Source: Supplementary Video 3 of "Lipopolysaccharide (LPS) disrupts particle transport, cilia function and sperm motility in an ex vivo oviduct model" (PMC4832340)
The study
The authors take pieces of the ampulla (middle part of the oviduct) from slaughtered cows in diestrus, keep them alive in buffer with or without LPS, and measure bound sperm motility, particle transport speed, cilia beat frequency and gene expression.

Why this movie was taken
It is the control example (no LPS) for particle transport; a matching movie shows an LPS-treated piece. The ampulla piece was opened lengthwise, pinned in a dish, and incubated 2 h in HEPES buffer at 37 °C. Beads 2.8 µm across (Dynabeads) were then added as particles and filmed at 37 °C, to be tracked by software. Single grayscale panel of transmitted-light type, with no fluorescent marker. The methods give 12 frames per second for 10 s at 640 × 480 pixels; this file has 50 frames at 414 × 309, so it may be cut or resampled and its real duration is unsure. No clock or scale bar is printed; the orientation of the tissue is not stated.

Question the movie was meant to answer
How, if at all, do particles move over the ampulla surface without LPS, at what speed and in what direction?

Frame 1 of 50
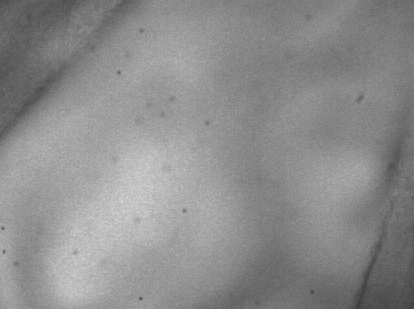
The mucosa of the cow's ampulla is thrown into folds covered by an epithelium of ciliated and secretory cells. In oviducts generally, each ciliated cell beats its cilia with a fast effective stroke and a slower recovery stroke, and neighbouring cells share a beat direction, so together they drive the overlying fluid and secretions, mostly toward the uterus. This current helps carry the egg, alongside muscle contraction. The 2.8 µm beads serve as passive cargo: their speed and direction report the net output of ciliary beating, here without LPS, as the baseline for asking whether a bacterial product disturbs transport.

The explant now presents a broad, smooth fold face, bordered on two sides by dark lines that are probably furrows or fold edges. About twenty beads lie scattered over it, mostly single, with one elongated pair or small clump. Some are sharp and others blurred, so they sit at different heights, either because the fold surface is curved or because some float higher in the fluid, where ciliary drive should be weaker. Individual cilia are not resolved, and one frame cannot show whether they beat or whether any bead is moving; the coming displacements must tell us, including whether some beads are stuck.

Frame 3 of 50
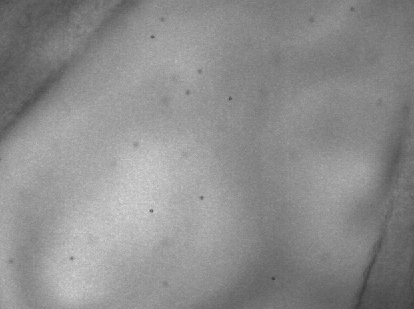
The epithelium is moving fluid: beads travel together over the fold, roughly parallel to its long dark edge, while the furrows stay put, so this is neither tissue contraction nor drift of the preparation. Beads can be followed through both steps, keeping their heading and roughly their pace, which suggests steady net flow from many cells beating in a shared direction rather than the random jitter of diffusion. No followed bead is stuck; two that seem to hold position are different beads arriving where others had left.

Transport is not uniform. Beads beside the long furrow cover about two to three times more ground per frame than those over the central bulge, and the direction turns toward the far edge of the fold. Uneven ciliation, local beat direction, fold shape or bead height could cause this. Several beads sharpen or blur as they travel, so their height relative to the focal plane changes. Cilia remain unresolved, so ciliary drive is the likely cause, though residual bath flow could contribute; whether this heading is uterine is unknown.

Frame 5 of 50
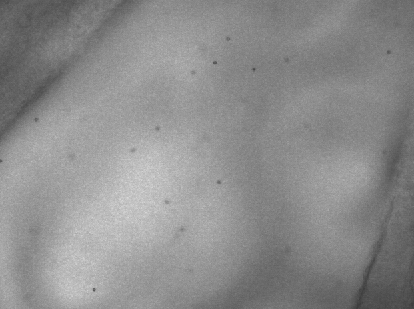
The epithelium keeps driving one steady, regionally patterned current, with no visible pause or reversal. Beads followed through both steps repeat nearly the same displacement and heading, as expected if many ciliary strokes average into continuous flow, though the beating itself remains unseen.

The pattern is now clearer: beads near both fold margins, not only beside the long furrow, cover more than twice as much ground per frame as the slowest ones over the central bulge, and those near the far margin travel more nearly along that edge. Beads at different focus within one neighbourhood move at similar pace, so location predicts speed better than apparent height does. This favours local differences in ciliary drive or fold shape over bead height alone, and uniform bath drift would not explain it, although a bath current shaped by the folds could. Two beads over the bulge blur or fade without signs of arrest, probably by leaving the focal plane. None of the clearly followed beads sticks to the surface.

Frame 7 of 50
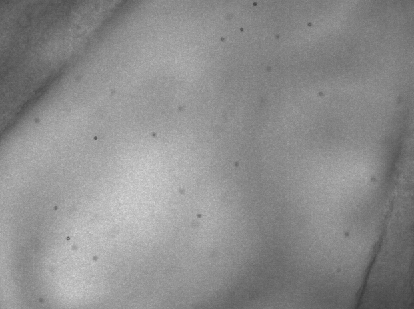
The epithelium keeps the same current running and now shows that flow quickens downstream of the bulge. Beads leaving the bulge cover about half again to twice as much ground per frame as those still on it, while beads along both fold margins remain fastest. Beads beside the long furrow travel almost parallel to it, so that stream shows no narrowing. Headings lean together only on the other side, where flow leaving the bulge runs obliquely toward the far edge and flow near that edge runs almost along it. Fluid converging there must speed up unless it escapes vertically. Where flow quickens without converging, stronger ciliary drive or fluid joining from another height is likelier; these are inferences, since neither vertical flow nor cilia are resolved.

A bead beside the furrow that seems parked has actually been replaced by one arriving from upstream. Individual beads sharpen or fade while keeping their course, so they probably change height without adhering. Beads advance several of their own diameters per frame, far too directed for diffusion, but uncertain frame timing prevents a firm speed.

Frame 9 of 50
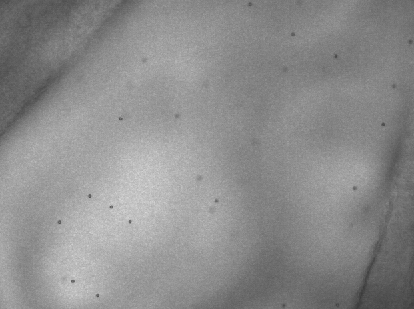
The epithelium keeps delivering steady flow with an unchanged regional pattern: beads beside the far margin still cover about two and a half times as much ground per frame as those over the bulge. Several beads leaving the bulge lengthen their steps slightly, which tentatively supports flow quickening along its course.

What changes is bead height over the upstream bulge. Three beads that were barely visible sharpen together while advancing slowly on nearly parallel paths, and the sharp beads that lay near them fade or are lost. Nearby beads keep their focus, so refocusing of the whole view is unlikely; fluid rising or sinking over the curved mucosa is a possible cause, though its direction is unknown. Farther along the bulge, a sharp bead and a blurred one travel side by side with their spacing kept, so at these heights flow varies little with depth. No bead that can be followed arrests, but the fate of those lost is unknown.

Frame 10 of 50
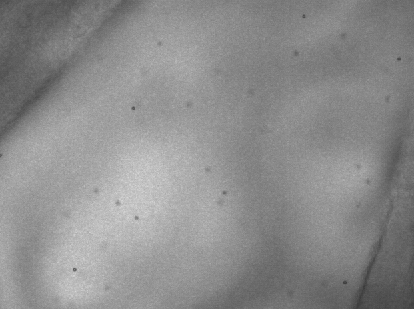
The epithelium keeps the same current running without pause. Over the slowest part of the bulge, three neighbouring beads advance in short, nearly parallel steps, while beads beyond it toward the long furrow cover about twice as much ground and those beside the far margin about three times as much. The folds stay put, so this remains fluid transport rather than tissue movement, probably the summed output of unseen ciliary strokes that differs locally in strength or is channelled by fold shape.

The three bulge beads that had just sharpened together now blur together, yet keep heading and pace. That quick reversal weakens my earlier idea of sustained rising or sinking flow there; small height fluctuations near the focal plane, or uneven image sharpness between frames, explain it as well. Beads elsewhere change sharpness in both directions, so sharpness alone is a poor guide to vertical flow. No clearly followed bead sticks.

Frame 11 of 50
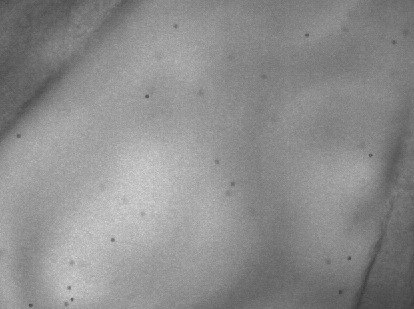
The epithelium keeps the same current running, with the same regional pattern. Beads on the slowest part of the bulge again make the shortest steps, those just downstream cover roughly one and a half times as much ground, and those along both margins more than three times as much. A sharp bead and a blurred one leaving the bulge still travel side by side with their spacing kept, so location continues to predict pace better than focus. Unseen cilia remain the probable drive.

The three bulge beads fade further without changing course while a neighbour just upstream sharpens, so whole-frame blur is a poor explanation. Slow height changes over the curved mucosa regain some weight, although rising and sinking cannot be told apart. A small group of beads also appears at the bulge's upstream end, having been carried into view or into focus. A sharp bead near there can no longer be matched confidently, so its arrest is neither shown nor excluded.

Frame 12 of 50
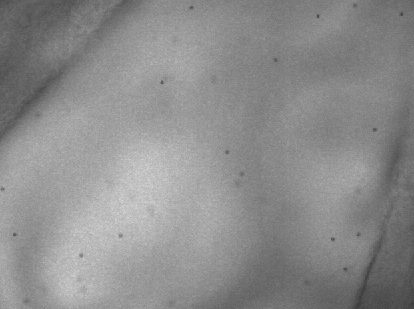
The epithelium keeps the current running, and the beads now show that flow slows as it reaches the bulge as well as quickening after it. The group that entered at the upstream end takes steps about one and a half times as long as those on the slowest part; the bead between them takes an intermediate step, and beads leaving the bulge regain the longer pace. Headings bend too, swinging toward the far margin over the slow region and back again beyond it. Fluid that slows like this must spread sideways or upward, so the bulge may deflect the stream, or cilia there may beat more weakly or at another angle; unseen cilia leave both open.

The entering group blurs together while the bead just ahead sharpens, so beads probably still change height locally rather than the whole view refocusing. The group's advance shows those beads are not stuck, though one sharp bead near the upstream edge is lost, its fate unknown. Both margins remain fastest.

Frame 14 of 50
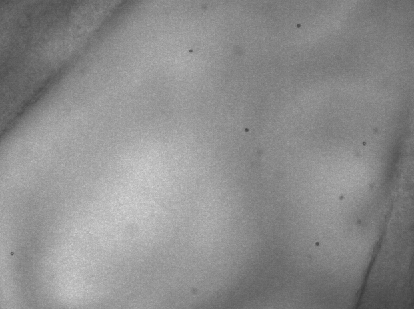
The epithelium keeps the current running, and beads between the far margin and the bulge now show a graded flow. Those nearest the margin take steps almost a quarter longer than a bead farther inside, yet all travel nearly along the edge. A bead entering between that lane and the bulge moves slower still and obliquely toward the margin, so fluid there probably skirts the bulge and feeds the faster stream. Graded ciliary drive or the fold's shape would both produce this.

Over the slowest part of the bulge, a fading bead still creeps forward with steps under a third as long as those at the far margin. A neighbour farther along can still be made out faintly, also creeping forward. The other beads there and the entering group are lost from view without leaving sharp beads at their old positions, so leaving the focal plane is likelier than arrest, although sticking out of focus cannot be excluded. In the far-margin stream, some beads sharpen while others blur, supporting individual height changes. Beads leaving the bulge keep their faster pace.

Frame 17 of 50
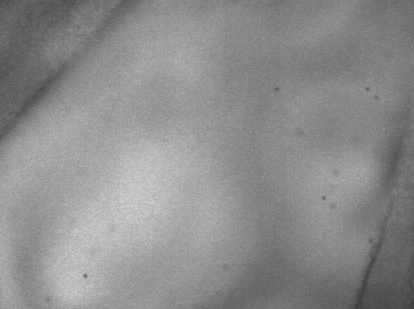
The epithelium keeps the current running, and one well-followed bead now supports quickening downstream of the bulge. Its step lengthens by roughly a tenth as it leaves, then holds that pace, still short of the margin streams. The quickening therefore appears within a single bead's path, not only between beads in different places.

In the far-margin stream, a faint bead almost against the fold edge takes the longest step, about a third longer than beads on the inner side of the stream. A passive wall would slow the fluid beside it, so this favours active ciliary drive near the edge, although a furrow channelling flow remains possible, and this bead gives only one clear step.

New beads reach the upstream end of the bulge, and one sharpens as it advances, while the bead leaving the bulge gradually blurs; heights thus still change locally. No followed bead arrests. Supply, heading and regional pattern persist without LPS, with cilia still unresolved.

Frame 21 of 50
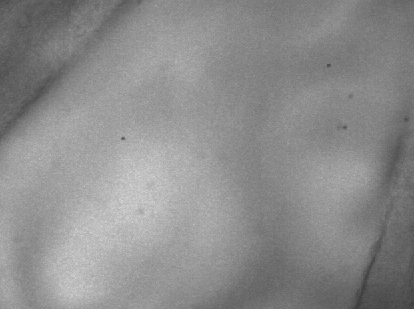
The epithelium along the far margin is still moving fluid fastest right at the fold edge. The single-step hint from before now holds over four steps: the bead hugging that edge moves on average about 60% farther per frame than beads just inside it, and roughly four times as far as those over the bulge. This strengthens the case for active ciliary drive near the edge, though the furrow could also channel flow and cilia remain unseen.

Just inside, two neighbouring beads show the graded flow directly. The one nearer the edge starts behind and draws level, moving about a tenth faster throughout. It sharpens while its partner blurs, yet its lead in pace persists, so position again seems to matter more than focus.

Over the bulge, three faint beads sharpen, slow slightly, then fade on parallel paths, much like the earlier trio. A sharp bead behind them blurs while still advancing at a similar pace before it is lost, so it leaves focus rather than stopping where it was last sharp. No followed bead arrests.

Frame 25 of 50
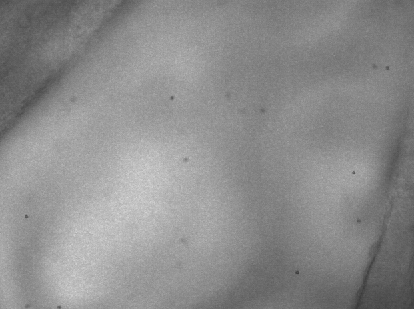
The epithelium keeps driving the current, and two beads followed through all four steps now show it quickening downstream of the bulge. The sharp bead on the furrow side lengthens its step by about a fifth while its course bends to run nearly parallel with the long furrow. A slower bead leaving the bulge sharpens and lengthens its step by about an eighth. The gain is progressive, so cilia downstream may beat more strongly or align better, or the fold may channel the stream; the cilia remain unseen.

At the upstream, furrow-side end, two sharp beads blur while advancing and slowing and are then lost, as another blurred bead sharpens. These opposite changes among close neighbours argue against refocusing of the whole view. Bobbing in uneven flow would explain them, but so would beads at different heights crossing the focal plane one after another in a shared rising or sinking stream. The sharp bead there now is a new arrival, not a stuck one.

The fastest edge-hugging bead has left the view; beads now beside the far margin still outpace those on the bulge two- to threefold. No followed bead arrests.

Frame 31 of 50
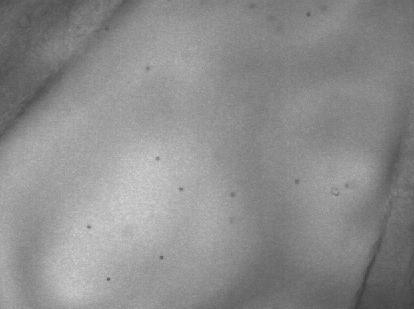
The epithelium keeps the same current running without LPS, and now shows streams drawing together as they quicken. Three neighbours downstream of the bulge close up sideways by about a fifth over four steps while each step lengthens by roughly 15%, so here at least part of the gain fits fluid converging toward the far-margin stream. Beads along the long furrow cover about two and a half times as much ground as those on the bulge, and those near the far margin at least twofold. Unseen cilia remain the probable drive.

A bead on the bulge goes from a dark blur to sharp, then to a pale-centred spot in the last frame, without changing pace or heading. That fits passage near or through the focal plane, but one frame's pale centre does not tell whether the bead rises, sinks or bobs.

Near the far margin, a larger pale-centred particle, perhaps a strongly defocused bead or a piece of cell debris, keeps nearly the same pace as a neighbouring bead. No followed bead arrests.

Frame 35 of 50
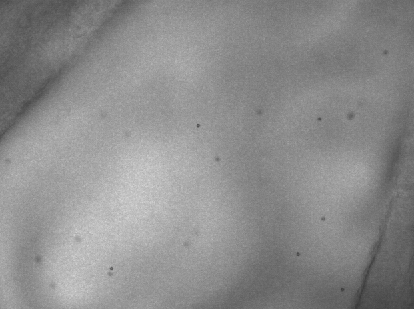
The epithelium keeps its current steady, and three neighbours in the far-margin stream again show how it is graded. The bead nearest the edge advances about a quarter farther than the innermost one, and the large particle between them travels at an intermediate pace, so the outer bead slowly pulls ahead of it. Graded ciliary drive or fold shape would still explain this. The particle darkens and becomes compact, then blurs, so its pale ring was mainly defocus. It stays wider than single beads even when sharp; since these beads are made to one size, it is probably a small cluster or a loose cell carried as passive cargo.

Downstream of the bulge, two beads lengthen their steps by roughly a quarter, repeating the local quickening. Over the bulge, beads fade yet keep creeping forward, so fading there is not arrest. The sharp bead near the upstream end is a newcomer. It and its close partner appear to exchange sharpness while advancing together, so the view as a whole is not refocusing, though two beads at different heights in one rising or sinking stream would do the same. No followed bead arrests; cilia remain unresolved.

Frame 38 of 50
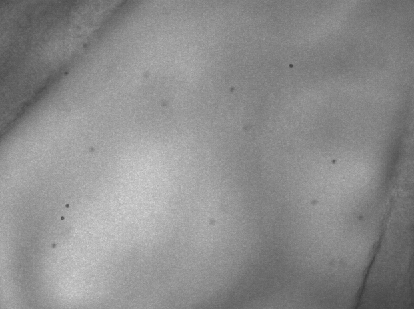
The epithelium keeps the current running, and fluid directly along the long furrow is now shown to move fast. Two beads on or just beside that dark line sharpen and advance parallel to it, covering about two and a half times as much ground per frame as beads over the bulge. Beads nearest the far edge also outrun those just inside by about a third, so fast flow at both margins looks built into this mucosa, through stronger ciliary drive or channelling by the furrows; cilia remain unseen.

Near the upstream end, the dark blurred particle sharpens into a clump of two or three beads, then blurs and is lost while moving on at the local pace. The two sharp beads nearby are not its fragments: they were already ahead as faint, separate beads. Such clumping can come from the beads themselves or from secreted mucus.

Two beads downstream of the bulge again quicken by roughly a fifth. No followed bead arrests.

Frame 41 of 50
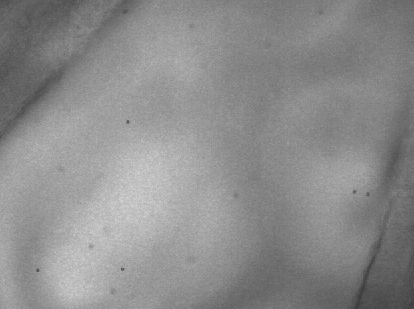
The epithelium keeps driving the current, and a bead between the long furrow and the bulge holds an almost constant pace and heading for three steps while going from faint to sharp. Over the same interval, the close pair on the bulge blurs and is lost after short forward steps. Near the upstream end, one bead sharpens as a neighbour blurs while both advance. These opposite changes support individual height shifts and make whole-view refocusing unlikely. Two faint beads also appear inside the bulge, too far in to have crossed the edge of view in one step, so beads pass there out of focus; the lost pair probably does too, though sticking cannot be excluded.

The regional pattern persists: beads on the furrow move over twice as far per frame as those on the bulge, and the bead nearest the far edge gains on its inner neighbour. A bead downstream of the bulge again quickens by about a fifth. The cilia that probably drive this remain unseen, and no bead still in view arrests.

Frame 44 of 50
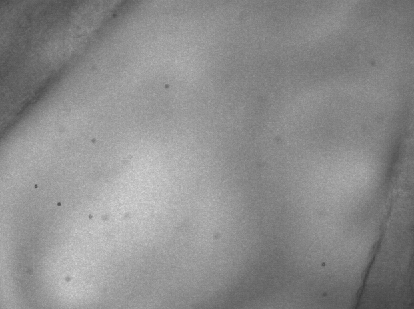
The epithelium keeps the current running, and a single bead now shows how flow slows over the bulge. Its steps shorten by a third or more over three frames, first sharpening and then fading, while it holds its course; it is still creeping forward when faint, so it has not stuck. Another bead, passing between the bulge and the long furrow, lengthens its steps by about a fifth. A third, farther back on that side, sharpens and blurs at nearly constant pace. Location again predicts pace better than focus, so locally weaker or differently angled ciliary drive, or deflection by the fold, remain the likely causes; the cilia are unseen.

Beside the far margin, a neighbouring pair stays graded: the outer bead moves about a fifth farther per frame, and three to four times as far as the slowing bulge bead. Both fade to blurs that are barely visible by now but keep advancing at almost their former pace, so they are leaving focus rather than sticking. The sharp pair now near the upstream end was already advancing there as blurs, so it reflects continuing supply, not adhesion.

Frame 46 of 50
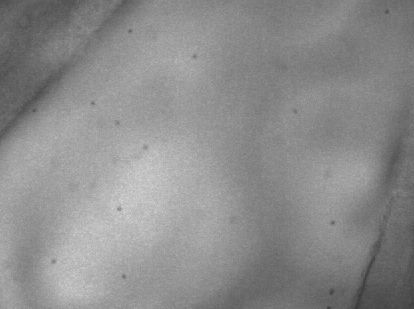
The epithelium keeps the current running, and neighbouring beads near the upstream end now show how flow falls off from the furrow side toward the bulge. The two sharp beads nearest the furrow side blur abruptly yet still advance. The outer one moves about a third farther than its partner and about twice as far as the beads already on the bulge. One of those sharpens as the pair blurs, at a slow and nearly constant pace. Such a smooth gradient suits ciliary drive that weakens or changes angle over the bulge, or a fold that diverts the stream; the cilia stay unseen.

The fastest beads, beside the long furrow and near the far edge, still move about three times as far per frame as the bulge beads. Beside the far margin, an elongated particle, probably two touching beads, has come in from upstream close to where another bead had been, so it is supply rather than arrest. A blurred bead at the upstream end is lost, its fate unknown. No followed bead sticks.

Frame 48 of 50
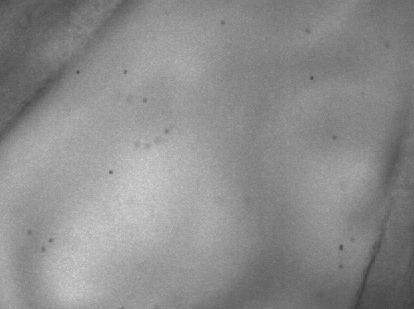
The epithelium keeps the current running, and a row of beads from the long furrow to the bulge now shows the falloff in flow at one moment. Each bead inward takes a shorter step: the furrow bead moves more than twice as far as the one two places in from its first neighbour, and nearly four times as far as a slow bead on the bulge. This smooth shear fits ciliary drive that weakens or changes angle toward the bulge, or channelling along the furrow, with cilia still unseen. It also means that one measured speed would depend on where beads are sampled.

Beside the far margin, the elongated particle and the bead behind it advance at similar pace, while a faint bead nearer the edge goes about a fifth farther.

On the bulge, a dim bead sharpens without changing course as another fades and is lost. Near the upstream end, one bead disappears and a different one comes into focus, so that is not arrest. No bead that stays in view sticks.

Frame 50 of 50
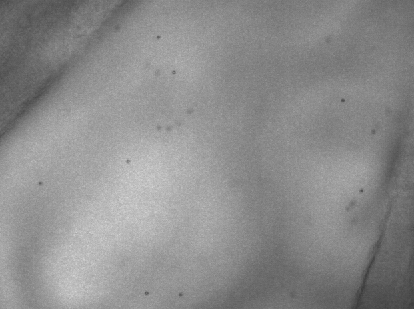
The epithelium ends the movie as it began, carrying beads in one continuous, regionally graded current. The furrow bead still goes about three times as far per frame as the slowest clearly visible bead on the bulge, and its two inward neighbours fall between. Four beads leaving the bulge keep their formation through both steps, so the local stream is coherent. Behind them the slowest clear bead changes from sharp to pale-centred with hardly any change in pace, again separating height from speed.

Beside the far margin, the outer bead pulls ahead of the elongated particle, which now tilts and resolves into two parts, supporting a bead pair.

The three beads at the upstream end all fade; at least one is seen advancing as it does so, and the fate of the others is unknown, while another bead comes into focus nearby. Throughout, no continuously followed bead stuck or reversed. Without LPS, this mucosa sustained directed transport, probably ciliary, though cilia were never resolved and uterine direction and absolute speed remain undetermined. An LPS effect needs the matching movie, sampled with this regional variation in mind.

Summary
The ampulla's ciliated cells probably drive this current: in oviducts generally, coordinated beating moves the overlying fluid, and the beads report its net output. Cilia are never resolved here, so a bath current shaped by the folds is not excluded. From frame 3 to frame 50, beads crossed the fold in one sustained, roughly shared heading while the furrows stayed put, which rules out tissue contraction or stage drift. Pace at any given place stayed constant to within a few percent throughout. The pattern was regional. Flow was slowest over the central bulge, slowing as it arrived (frames 12, 44) and quickening beyond it (17, 25, 31); one bead followed from the bulge nearly doubled its pace. It was about two to four times faster along both margins (11, 21, 38, 48). Many beads sharpened or blurred while keeping pace, so they changed height without arresting. No continuously followed bead stuck or reversed, though several were lost from view. No clock is printed: fifty frames span about 4 s at 12 per second, or 10 s if resampled.

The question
The movie answers partly. It clearly shows that without LPS, free beads move over the mucosa in a directed, sustained current, too coherent for diffusion; frames 3–5 establish this and 50 still shows it. Direction is clear relative to the tissue: parallel to the long furrow beside it, more oblique toward the far edge over the bulge, then nearly along that edge (7, 25). Whether that is uterine is unknown; in mice in vivo, fluid ran toward the fimbria while cilia carried the cumulus-oocyte complex the other way [PMC13128679], so bead direction need not equal egg direction. Speed is clear only in relative terms: about two bead widths per frame on the bulge, seven or eight along the furrow. Taking a sharp bead as 2.8 µm, that is roughly 70 to 270 µm/s at 12 frames per second, or 30 to 110 µm/s if the frames span 10 s. The matching LPS example also shows sustained one-way transport with similar median steps, so two single fields do not establish an LPS effect; replicate explants are needed.

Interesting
First, transport is strongly zoned. Both margins outrun the bulge throughout, so ciliated cells may be denser, or beat faster or better aligned, near fold edges; the furrows may instead channel flow. The pattern is certain here, its cause is not. In bovine salpingitis, mean bead speed did not change significantly but its variability rose [PMC6659645], so spatial variation deserves measuring. Map beat frequency and direction by high-speed imaging, then stain the same fold for acetylated tubulin.

Second, beads slow onto the bulge and quicken beyond it. Toward the far margin, neighbouring paths draw together as they quicken (31). Straight beyond the bulge they do not narrow, and on arrival they spread little, so sideways flow alone does not balance the speed change; exchange with fluid at other heights is likely, unless the slope of the fold distorts the projected speeds. Test with three-dimensional bead tracking, and block ciliary motility to expose any residual bath flow.

Third, focus hardly affects pace: at the same place, blurred and sharp beads move at nearly the same speed. Neighbours often change focus in opposite ways, which excludes simple refocusing of the view but not a shared rising or sinking stream. No followed bead adheres, although some travel as pairs or a small clump. Weak adhesion could reflect a thin or well-cleared mucus layer; bead coating and lost beads limit confidence. Compare coated beads, labelled mucus and cumulus-oocyte complexes over longer recordings.

